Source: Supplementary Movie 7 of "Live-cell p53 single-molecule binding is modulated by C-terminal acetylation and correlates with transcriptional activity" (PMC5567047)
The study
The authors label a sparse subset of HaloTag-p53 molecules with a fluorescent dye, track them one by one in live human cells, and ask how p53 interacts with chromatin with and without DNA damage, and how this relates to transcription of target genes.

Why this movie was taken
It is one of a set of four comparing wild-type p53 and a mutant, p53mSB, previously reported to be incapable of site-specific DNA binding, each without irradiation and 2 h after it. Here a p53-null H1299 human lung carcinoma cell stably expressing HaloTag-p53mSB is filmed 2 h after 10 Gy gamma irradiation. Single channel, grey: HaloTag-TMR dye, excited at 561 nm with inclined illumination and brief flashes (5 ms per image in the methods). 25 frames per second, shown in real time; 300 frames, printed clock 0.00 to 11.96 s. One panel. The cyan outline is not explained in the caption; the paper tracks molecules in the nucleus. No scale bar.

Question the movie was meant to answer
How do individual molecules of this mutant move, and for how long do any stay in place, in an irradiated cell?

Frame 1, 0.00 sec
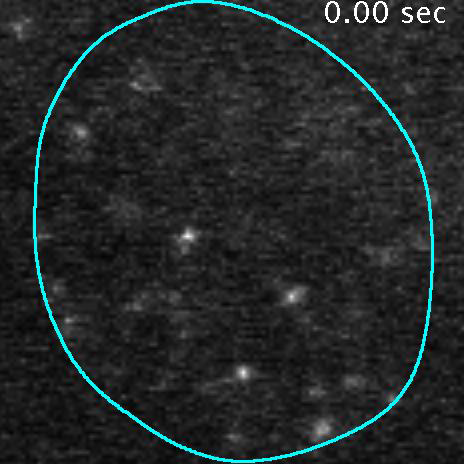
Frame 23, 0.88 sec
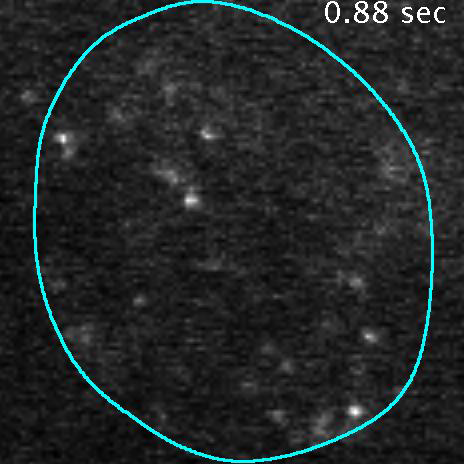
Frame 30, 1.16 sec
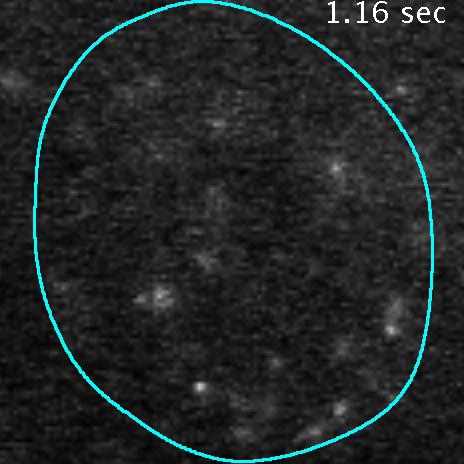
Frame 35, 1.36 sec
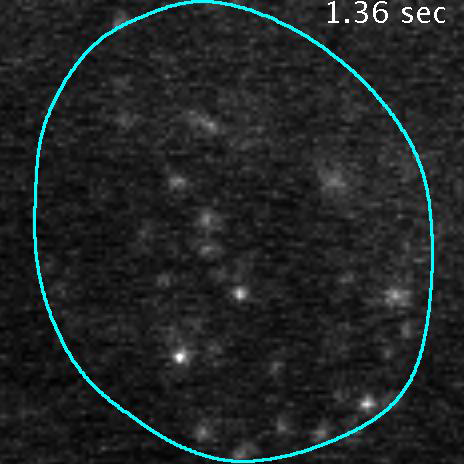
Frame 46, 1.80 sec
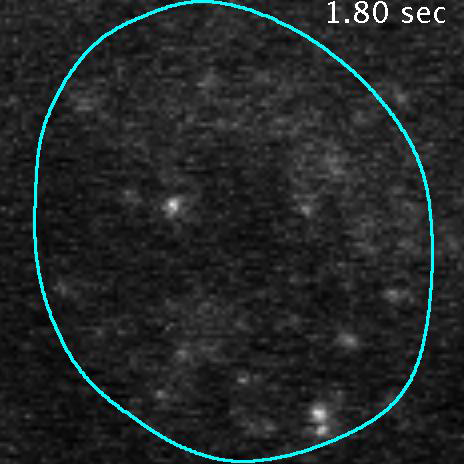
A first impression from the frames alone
The longest p53mSB holds seem to lie at the nuclear edge. Seen: the 10.9 s site, the dim recurring place on the opposite edge and a likely hold of about 1 s on another stretch of the lower edge are all beside the outline. Interior holds are mostly tenths of a second to about 2.6 s. According to the notes, the unirradiated companion film also has an 8.7 s hold near the edge. Inference: peripheral heterochromatin, lamina or pore partners might retain a mutant that cannot recognise targets, independently of damage. Membrane-attached or perinuclear molecules seen in projection are the main alternative. The number of sites is very small.

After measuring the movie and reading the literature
Edge preference of long p53-mutant holds remains unproven
Four of the six longest-lasting mutant p53 spots in two cells lie near the nuclear edge, but six spots are too few to prove a preference, and similar spots just outside the outline and deep inside the nucleus make retention by the nuclear edge an unproven reading.

What is missing comes first: there is no lamina or pore marker, no depth information and no dye control in parental H1299 cells, and only two mutant cells were filmed. Retention by the nuclear edge therefore cannot be tested here.

p53mSB is a p53 mutant described as unable to recognise its DNA targets. The first reader noticed that its longest pauses lay at the nuclear edge. The individual sites are real. One, about 0.3 um from the lower outline, lasts 10.9 s with gaps of at most 0.12 s and ends in a single step. The one on the opposite edge is dim and broad, more like a faint out-of-focus source than repeated landings. The third is weak.

I mapped persistent spots with 1-s running medians, checked with sign-flipped data, and compared rim counts with short tracks away from the long holds. This corrected my earlier null, which hid part of the excess. In the two mutant films 5 of 16 holds of at least 1 s are within 1 um of the line (4.2 expected), 4 of 8 of at least 2 s (2.0 expected, p=0.10), and 4 of 6 of at least 3 s (1.5 expected, p=0.04). The 3 s result persists across thresholds but weakens with other rim widths (p=0.07, 0.15), and is uncorrected for many tests. Power is low, so absence of a preference is not shown either.

Several measurements favour an ordinary account. Hold time does not correlate with distance from the edge. The unirradiated mutant's longest hold is 4.8 um inside. Just outside the outline, mutant holds of 1 s and 2 s are at least as frequent per short track as at the rim (11.3 against 5.4, and 5.7 against 4.3 per 1000), though counts are 2-5 and none there reaches 3 s. The clearest rim excess is in irradiated wild type (8 of 16, 3.6 expected, p=0.014), while unirradiated wild type has none (0 of 6). The MCF-7 films' longest holds are interior.

The paper does not map position in anything I read or viewed, but plots mSB residence times to about 9 and 11.5 s, so long holds are ordinary in its own data. Its dye control is MCF-7 only. The nearest work opened relates p53-mSB to DNA density, not to the edge.

My reading (70%, inferred) is chance from few sites plus some perinuclear signal. Seen: a weak excess near the line. Untested: its cause. True retention is about 10%.

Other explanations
1. Perinuclear or membrane-attached material seen in projection; about 45% for at least some edge spots (overlaps with the main explanation). For: hold rate outside the line; non-specific TMR bands, and spots outside the nucleus in parental MCF-7. Against: authors found no trackable spots inside parental MCF-7 nuclei; no mutant hold of 3 s or more outside. Not testable here.

2. True retention by lamina, pores or peripheral heterochromatin; about 12%. For: 4/6 at 3 s or more, both mutant films in the same direction, seen with and without IR. Against: nothing at 1 s, rim-width dependent, two cells, one of the four sites looks out of focus, no marker.

3. Ordinary long tail of p53mSB dwell times, independent of place; about 35% as sole account. For: Supplementary Fig. 3d plots mSB dwell times to about 9 s (IR) and 11.5 s (0 h); no rim excess at 1 s. Against: the 3 s subset.

4. Drift, splicing or repeated frames; under 2%.

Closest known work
PMC5567047 (source; opened): same films; reports the mSB dwell-time distribution, not its position.
PMC10575952 (passages opened), the nearest: p53 and p53-mSB tracked against DNA density. Wild-type bound molecules sit in DNA-dense regions; mutants lacking the C-terminal disordered region are poorly recruited there. Same: molecule, and linking place with binding. Differs: local DNA density, not distance from the edge; no dwell-time map in the passages read.
PMC4095940 (abstract only): c-Myc and P-TEFb explore the nucleus differently.
PMC9716746 (abstract only): p53 loss and lamina/pore components; regulation, not retention.
PMC4144071, requested from memory, is not in the open collection.
Left as new, if real: an edge bias of holds lasting 3 s or more, which the papers read do not report.

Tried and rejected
Detection-density null including long holds: biased towards finding no excess, replaced; it had given p=0.09 at 3 s and 0.22 at 2 s. Short-gap tracking: p=0.015 at 2 s, but splits dim holds. Low threshold (5-6): many false sites in sign-flipped data. Plain area as null: detections are uneven. Width fits touching the cyan line or image border failed; the 3.6 px width at (321,430) is unreliable. The threshold-12 control gave one false site in Movie 5.

